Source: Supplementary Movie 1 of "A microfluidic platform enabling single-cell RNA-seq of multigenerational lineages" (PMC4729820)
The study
The authors build a microfluidic chip in which suspension cells are held in traps, cultured and imaged over generations, then released for single-cell RNA-seq. They use mouse L1210 lymphocytic leukaemia cells and primary activated mouse CD8+ T-cells.

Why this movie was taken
It documents the loading step that precedes culture. Transmitted white-LED light, no fluorescent marker; cells appear as small dark spots. One view of part of the 20-lane array, with black borders at the sides. Each lane is a row of trapping pockets, each bypassed by a serpentine channel; bypass channels flank the lanes. The wide vertical strip at left is probably the left bypass channel, where a dilute suspension (2 × 10^5 cells per ml in Methods) enters and is driven towards the lanes by pressure. Channels are 17 µm deep. Playback is 2X real speed; no clock or scale bar is visible in the frames supplied. The caption does not say which cell type is loaded.

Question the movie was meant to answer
How do cells move and where do they settle when a suspension is flowed through the array?

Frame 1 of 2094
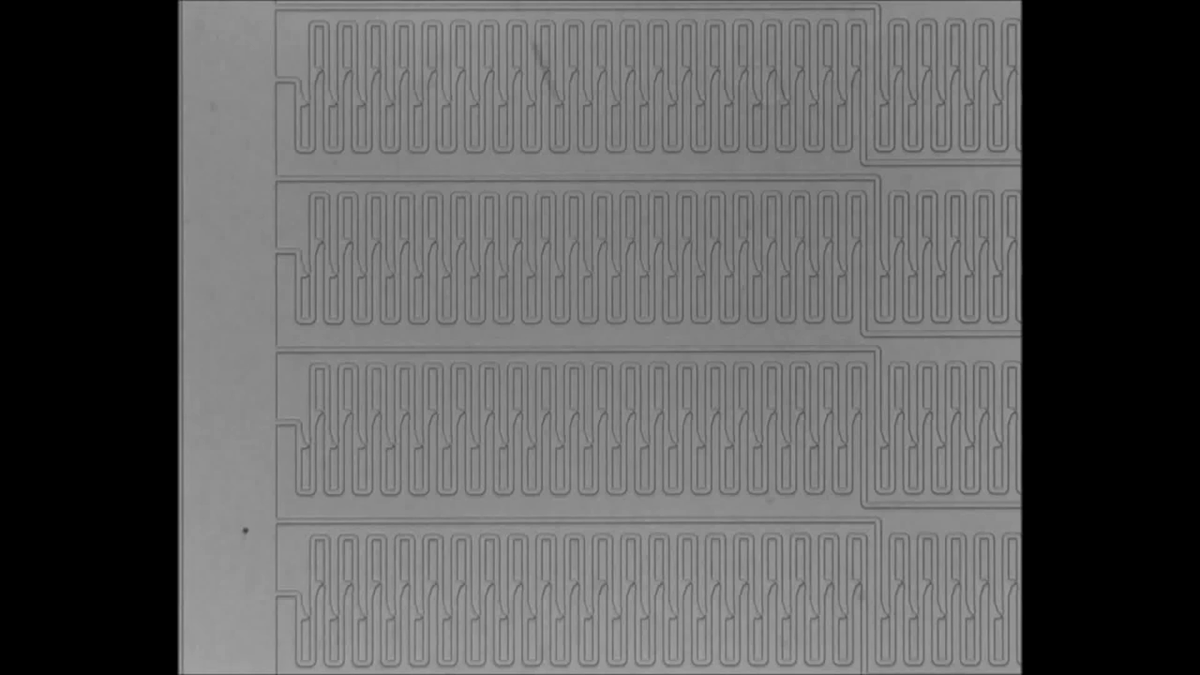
The system is a suspension of mouse lymphocytes, either L1210 leukaemia cells or activated CD8+ T-cells, about to be sorted into single pockets by flow alone. These round cells grow without attaching to a surface, so to follow one cell and its descendants, something must hold it in place while medium keeps moving past. Here each lane is a chain of pockets, and each pocket offers a short path through a narrow gap alongside a long serpentine detour. In traps of this general design, an empty pocket draws the larger share of flow, so an arriving cell is carried in and lodges at the gap, too large to pass easily. Its body then partly plugs the pocket and diverts later cells along the detour to the next vacancy. The movie tests whether cells here settle that way.

At the start the array appears unoccupied: no distinct cell-like spot sits in any visible pocket or serpentine. One compact dark spot in the wide supply channel is probably an arriving cell, though a single frame cannot exclude debris or show whether it is moving. Such sparseness fits the dilute suspension, about one cell per 5 nanolitres, which should bring cells to the lanes well separated.

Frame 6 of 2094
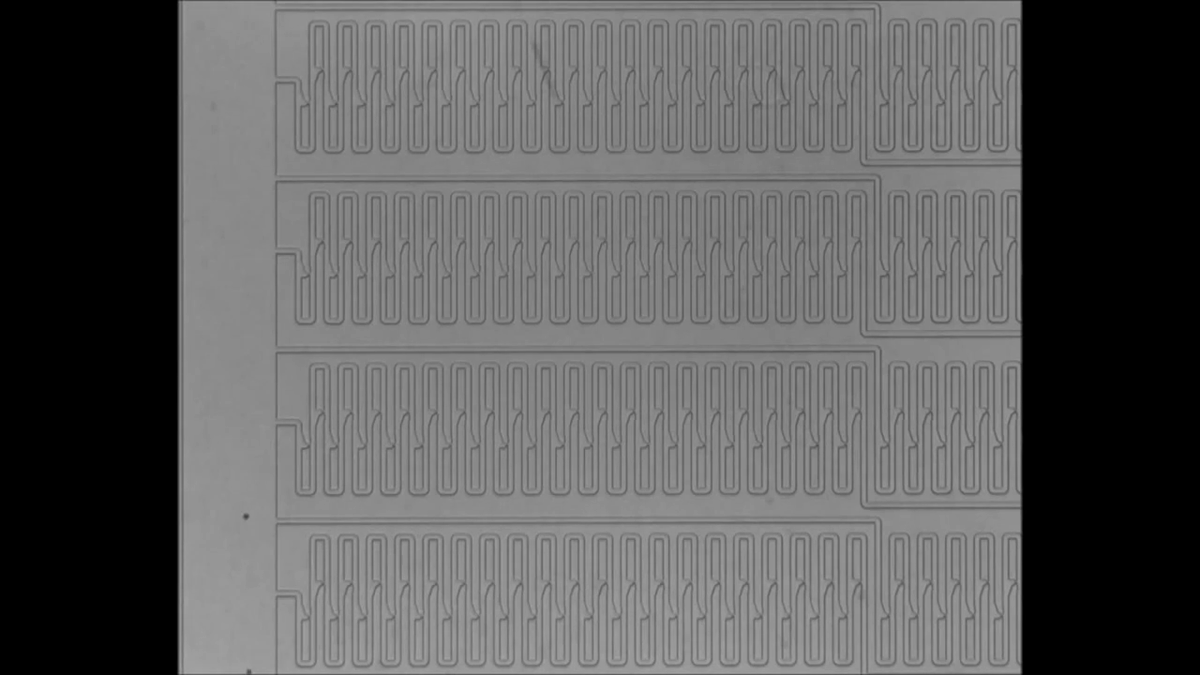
The flow is now carrying cells along the supply channel past the entrances to the array. The spot suspected of being a cell has moved about one and a half of its own diameters along this channel, to the opening of a straight passage between the first two lanes (counted from the end where cells are entering), without turning in. It is therefore free rather than stuck to the glass or polymer, although debris would drift the same way. Fluid drag almost certainly moves it: lymphocytes crawl only micrometres per minute, far too slowly for a step like this.

A second, similar body is just entering the channel, a little less than one lane spacing behind and on nearly the same path. At this scale flow is laminar, so cells tend to keep to their streamlines. Probably only those travelling close to the lane-side wall are drawn into a lane. No pocket shows a cell yet, so trapping itself is still untested.

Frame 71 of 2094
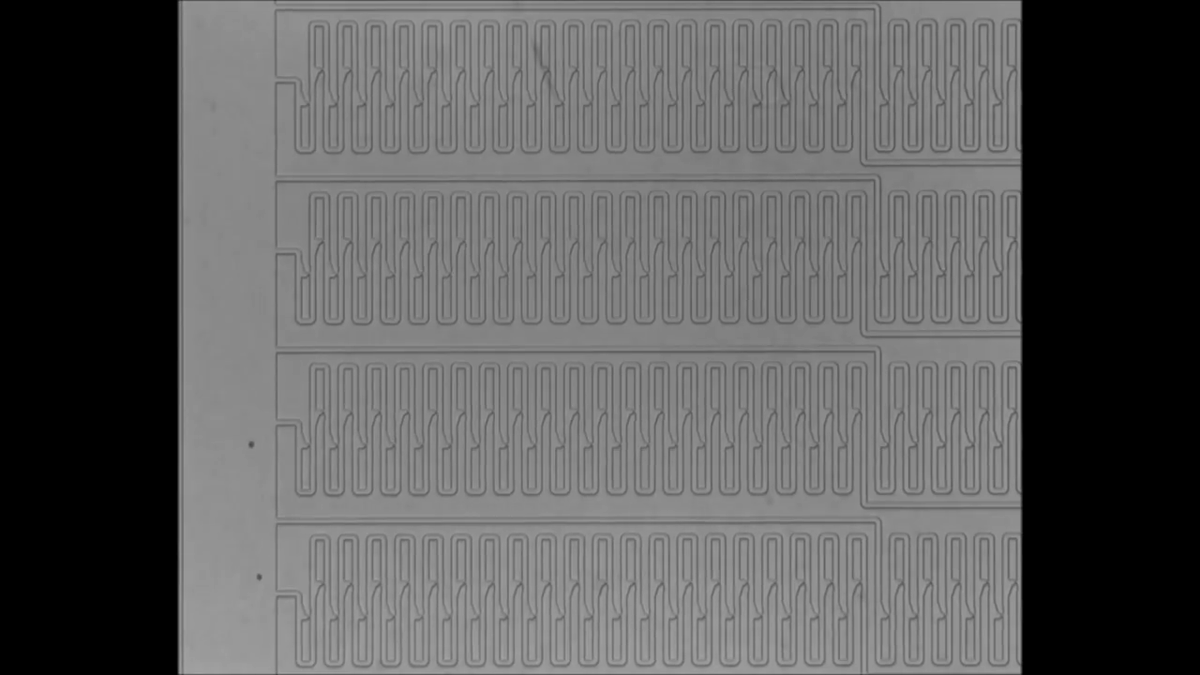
Both cells have stopped making headway, because short backward kicks now cancel the flow along the supply channel while a weaker cross-flow draws the cells toward the lanes. They first drifted steadily onward. Then, about every 12 frames, a fast kick threw both back together, sometimes smearing them along the channel axis, and between kicks they drifted on at only slightly less than their earlier speed. Moving in step rules out their own motility. The drift survives between kicks, so the supply flow has not simply been balanced at its two ends; brief pressure pulses probably oppose it.

The trailing cell lies nearer the wall and swings to and fro across the first lane's mouth, as if it were being held there. Both cells edged toward the wall throughout, and the gap between them narrowed, as expected where fluid bleeds into lanes. My earlier idea that only wall-hugging cells are captured now looks too strict, since cancelling the through-flow gives the cross-flow time to bring cells in from farther out. Neither has entered a lane, so trapping remains untested.

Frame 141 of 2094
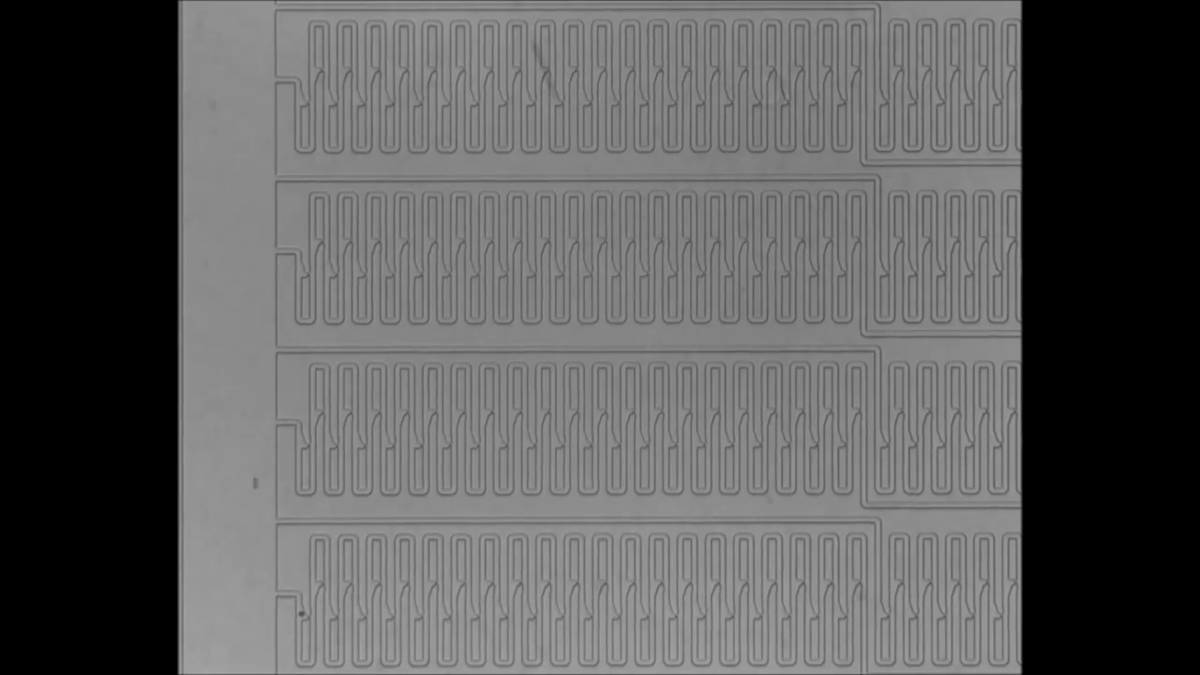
The flow has delivered the first cell into a lane. Repeated kicks kept the trailing cell level with the first lane's mouth, swinging only a cell diameter or two either way, while the cross-flow moved it sideways in small steps. At the wall it sped up, turned in, and now sits just before the first pocket. That acceleration is what a cell carried by fluid should show where streamlines converge on a narrow opening, and it argues against crawling. One view cannot yet separate lodging from a brief pause before the detour.

The leading cell shows why entry is a matter of position. It felt the same kicks but was farther from the wall and away from any mouth, so the rocking gave it no entrance. Its kicks slightly outweighed the drift between them, so it lost ground over the interval, and the latest kick is sweeping it back faster, smearing it along the channel axis. The supply flow is therefore alternating rather than reversed for good, which gives cells that overshot an entrance another pass.

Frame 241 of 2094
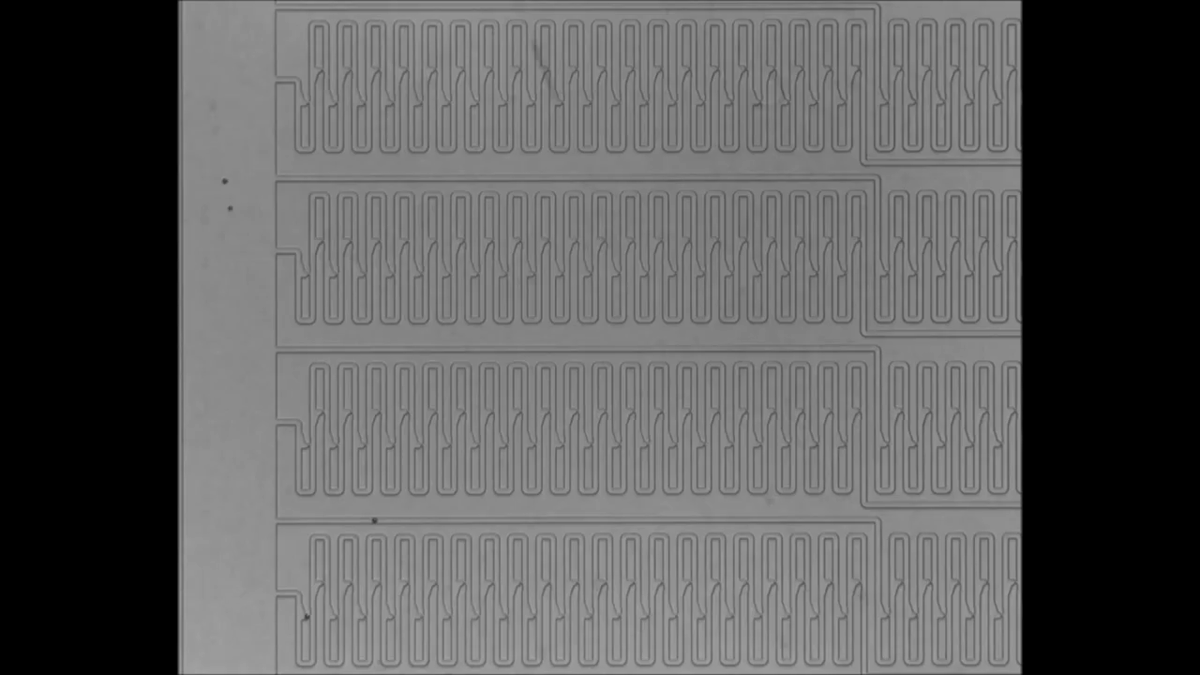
The first pocket now appears to have captured its cell. Early in the interval the cell shifted slightly deeper, toward the narrow gap, and it has stayed there through every later kick. Such a sustained hold favours lodging over the brief pause I allowed for, although no later cell has yet shown whether flow in that lane now takes the detour.

One strong kick carried the other cell back to the straight passage between the first two lanes. Smaller kicks then kept it rocking across that opening while it edged inward, until it was drawn in and moved much faster, as expected when fluid funnels from a wide channel into a narrow one. I had considered only the stepped mouths as entrances; this passage is another, and probably feeds the pockets starting farther along.

Late in the interval a longer surge in the kick direction brought two new cell-like bodies, close together, from the opposite end of the supply channel. The passage cell took its longest steps at about the same time. Cells can therefore reach the lanes from either end, perhaps including some that overshot earlier, and even a dilute suspension can deliver near-neighbours.

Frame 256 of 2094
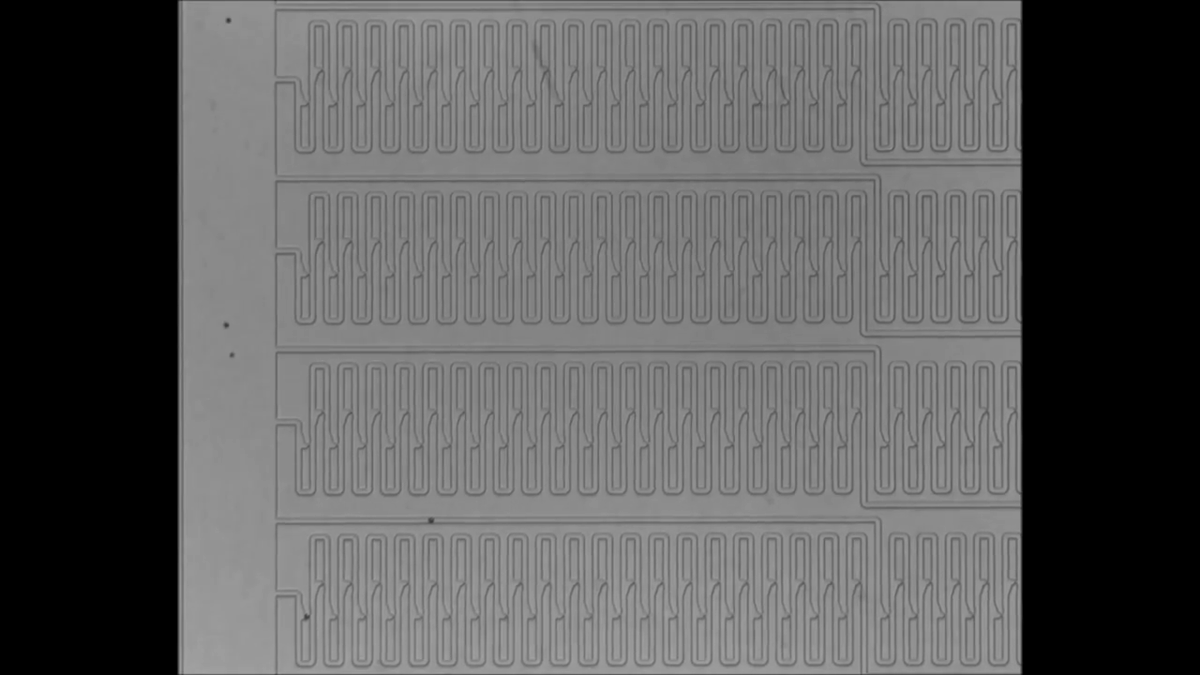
A surge along the supply channel has also quickened flow into the lanes, so the two are linked. The paired cells first drifted slightly the other way, then were swept rapidly past the third lane's mouth, smearing along the channel, before slowing and becoming compact again. They kept almost the same spacing and moved barely toward the wall, as expected when fast through-flow leaves little time for lane inflow to bend their paths. This supports my earlier idea that cancelling the supply flow favours entry.

The cell in the straight passage advanced about 60% faster while the pair was being swept along, then slowed as they did. It never reversed, even when the pair drifted the other way. Probably a steady pressure across the lanes keeps it moving, and the surge adds to this by raising the pressure at the lane entrances. It has not yet reached a pocket.

The captured cell stayed put throughout, strengthening the case that it is lodged. A third cell-like body has also entered, again from the far end, beyond the fourth lane.

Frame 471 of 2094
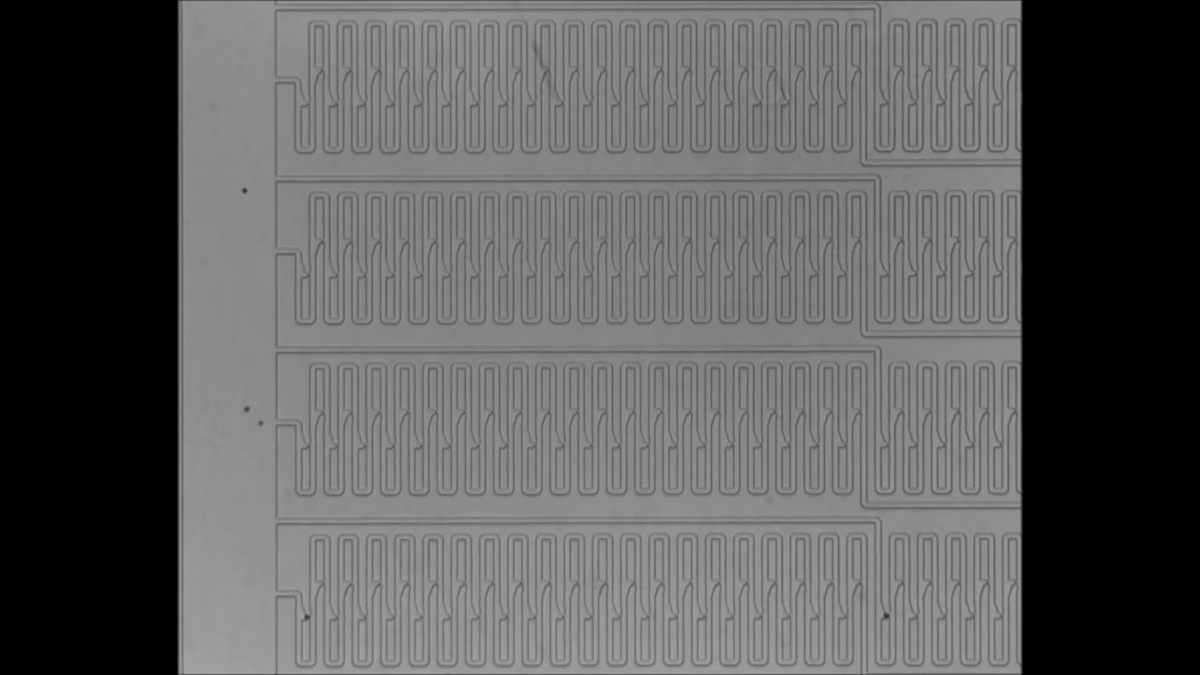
A second pocket has now received a cell, at the start of the next set of traps. The cell in the straight passage moved without reversing to its end, turned in and now sits at the first pocket there. This confirms that the passage feeds those pockets, bypassing earlier ones, so distant traps need not wait for nearer ones to fill. It has only just arrived, so lodging is unproven; the first captured cell has not moved.

In the supply channel, one more surge brought the pair to the second lane, and kicks about every 12 frames have since held its leading cell there. Each kick was undone by the drift that followed, so that cell ended almost level with the second lane's mouth, with almost no net progress along the channel but steady progress toward the wall. Such close balance around a vacant entrance suggests that the operator is timing or tuning the kicks to keep a chosen cell in place. The third cell gained on the pair, and the pair drew closer together, as expected if the lanes between them keep draining fluid.

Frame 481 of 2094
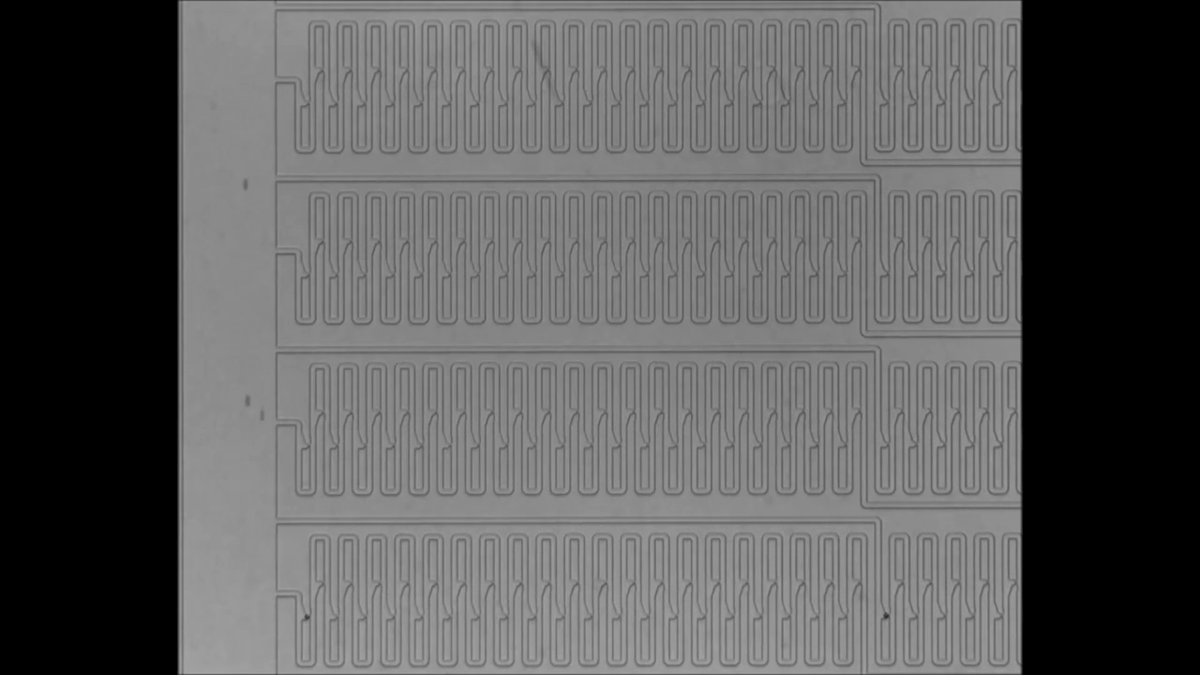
One cycle of the supply channel's rocking has passed, carrying all three free cells in unison. The drift first took them away from the lane mouth; then a kick returned them roughly half that distance at higher speed, smearing them along the channel axis. The spacing between them barely changed, so the whole visible stretch of fluid moved together, as a pressure change at an end of the channel would make it do.

The leading cell of the pair was level with the second lane's mouth, drifted just past it and is now being pushed back. The swing costs it little, because the kick keeps it near the opening. All three moved barely closer to the wall, so at that distance lane inflow needs many such cycles to capture a cell.

Both cells in pockets stayed still. In a companion film of the same device, reversing the lane flow lifts cells off their gaps and lets them be carried out. Their steadiness here therefore suggests that the rocking does not reverse flow through the lanes, and modestly supports lodging of the second cell.

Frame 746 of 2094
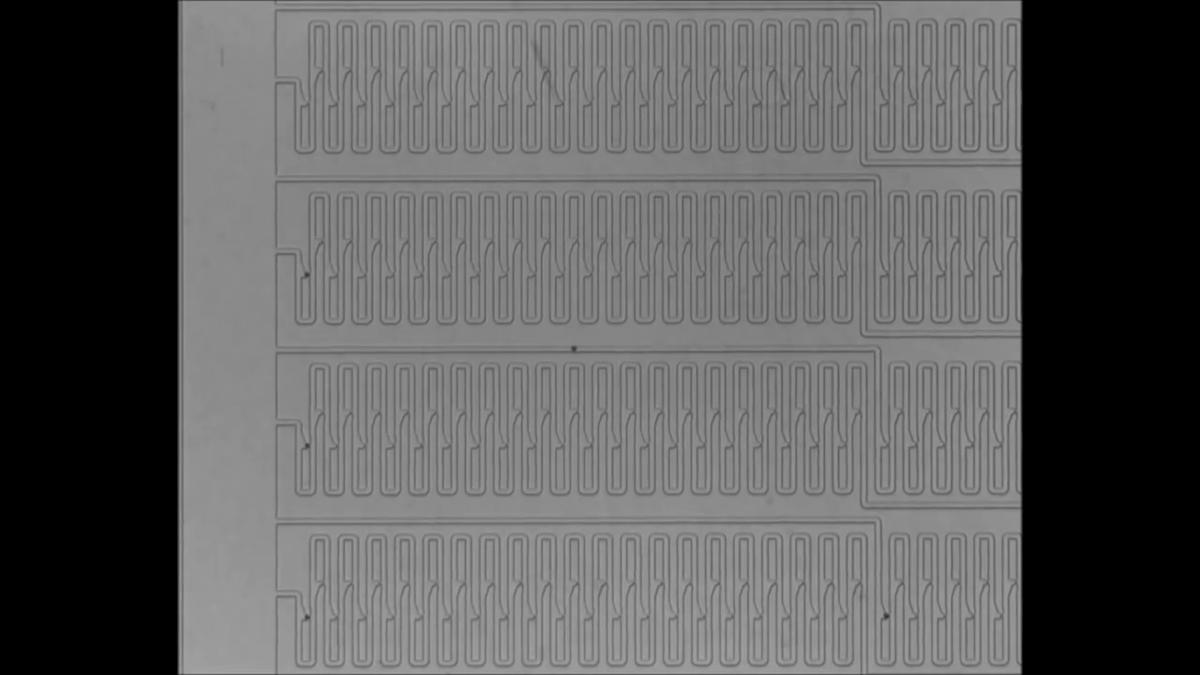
The three free cells have been sorted one by one into different entrances, so cells that arrived together are going to separate traps. The leading cell of the pair, held by the kicks beside the second lane's mouth, entered it first and has since stayed in the first pocket. The drift then outweighed the kicks and took the others back. The partner returned to a straight passage it had already passed, was rocked across that opening until it reached the wall, and was drawn in. A stronger surge next pushed the third cell, by then close to the wall, to the third lane's mouth, and it settled in the first pocket there. Each shift of the balance brought another cell to a vacant entrance, which favours deliberate steering over random fluctuation.

Four pockets now hold a cell, and the two earlier ones have not shifted, consistent with lodging. The partner in the passage never reversed and recently doubled its speed. A faint streak rushing along the supply channel from the far end shows that a surge is under way there too, so the same pressure change probably drives both. No cell has yet met an occupied pocket, so the detour remains untested.

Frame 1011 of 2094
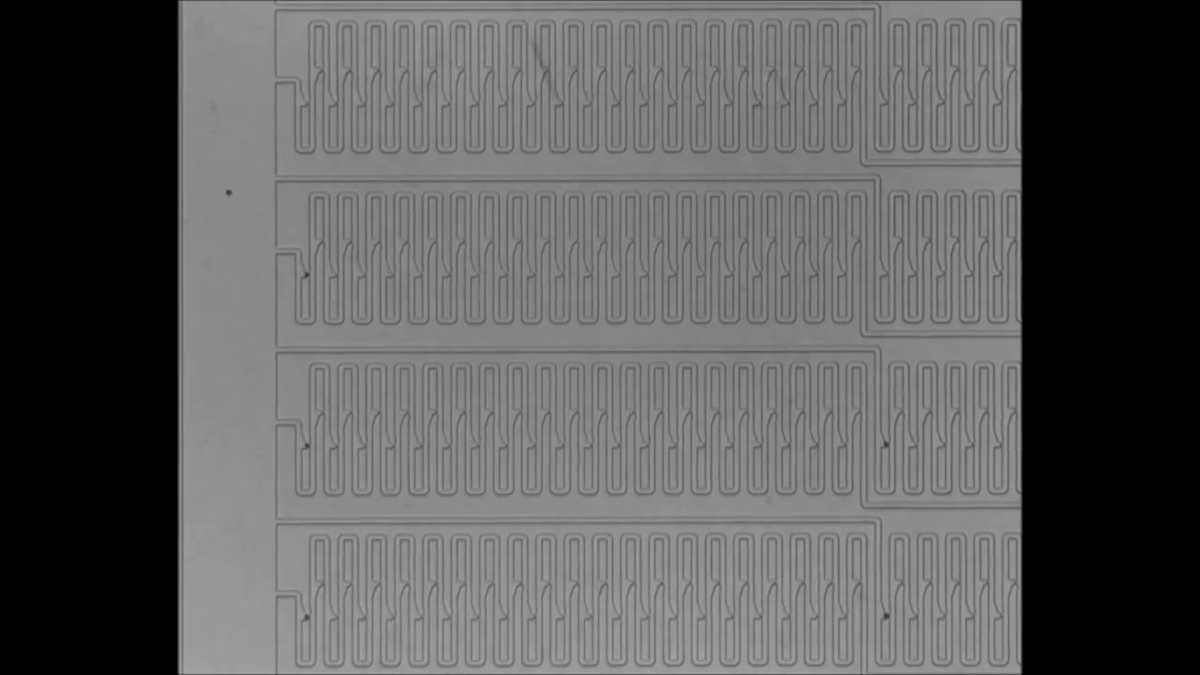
The flow has filled a fifth pocket, and again the cell stopped at the first trap it met. The partner cell advanced along its straight passage, turned at the end and settled in the first pocket of the next set, where it has stayed. It ran at about twice its usual speed while the supply flow surged and slowed once the surge ended. Flow across the lanes thus follows the supply pressures in strength, although it never reversed.

The surge acted like a search for the next cell. The body seen earlier as a streak was swept the whole visible length of the channel and lost past the first lane. A second, larger cell then arrived from the far end, and the surge stopped as that cell came level with the straight passage between the third and fourth lanes, one of the entrances whose pocket is still empty. Repeated kicks have held it there since, rocking across the opening while it edged to about mid-channel, probably because fluid keeps draining into the lanes. The four earlier captives held still throughout, consistent with lodging. No cell has met an occupied pocket, so the detour remains untested.

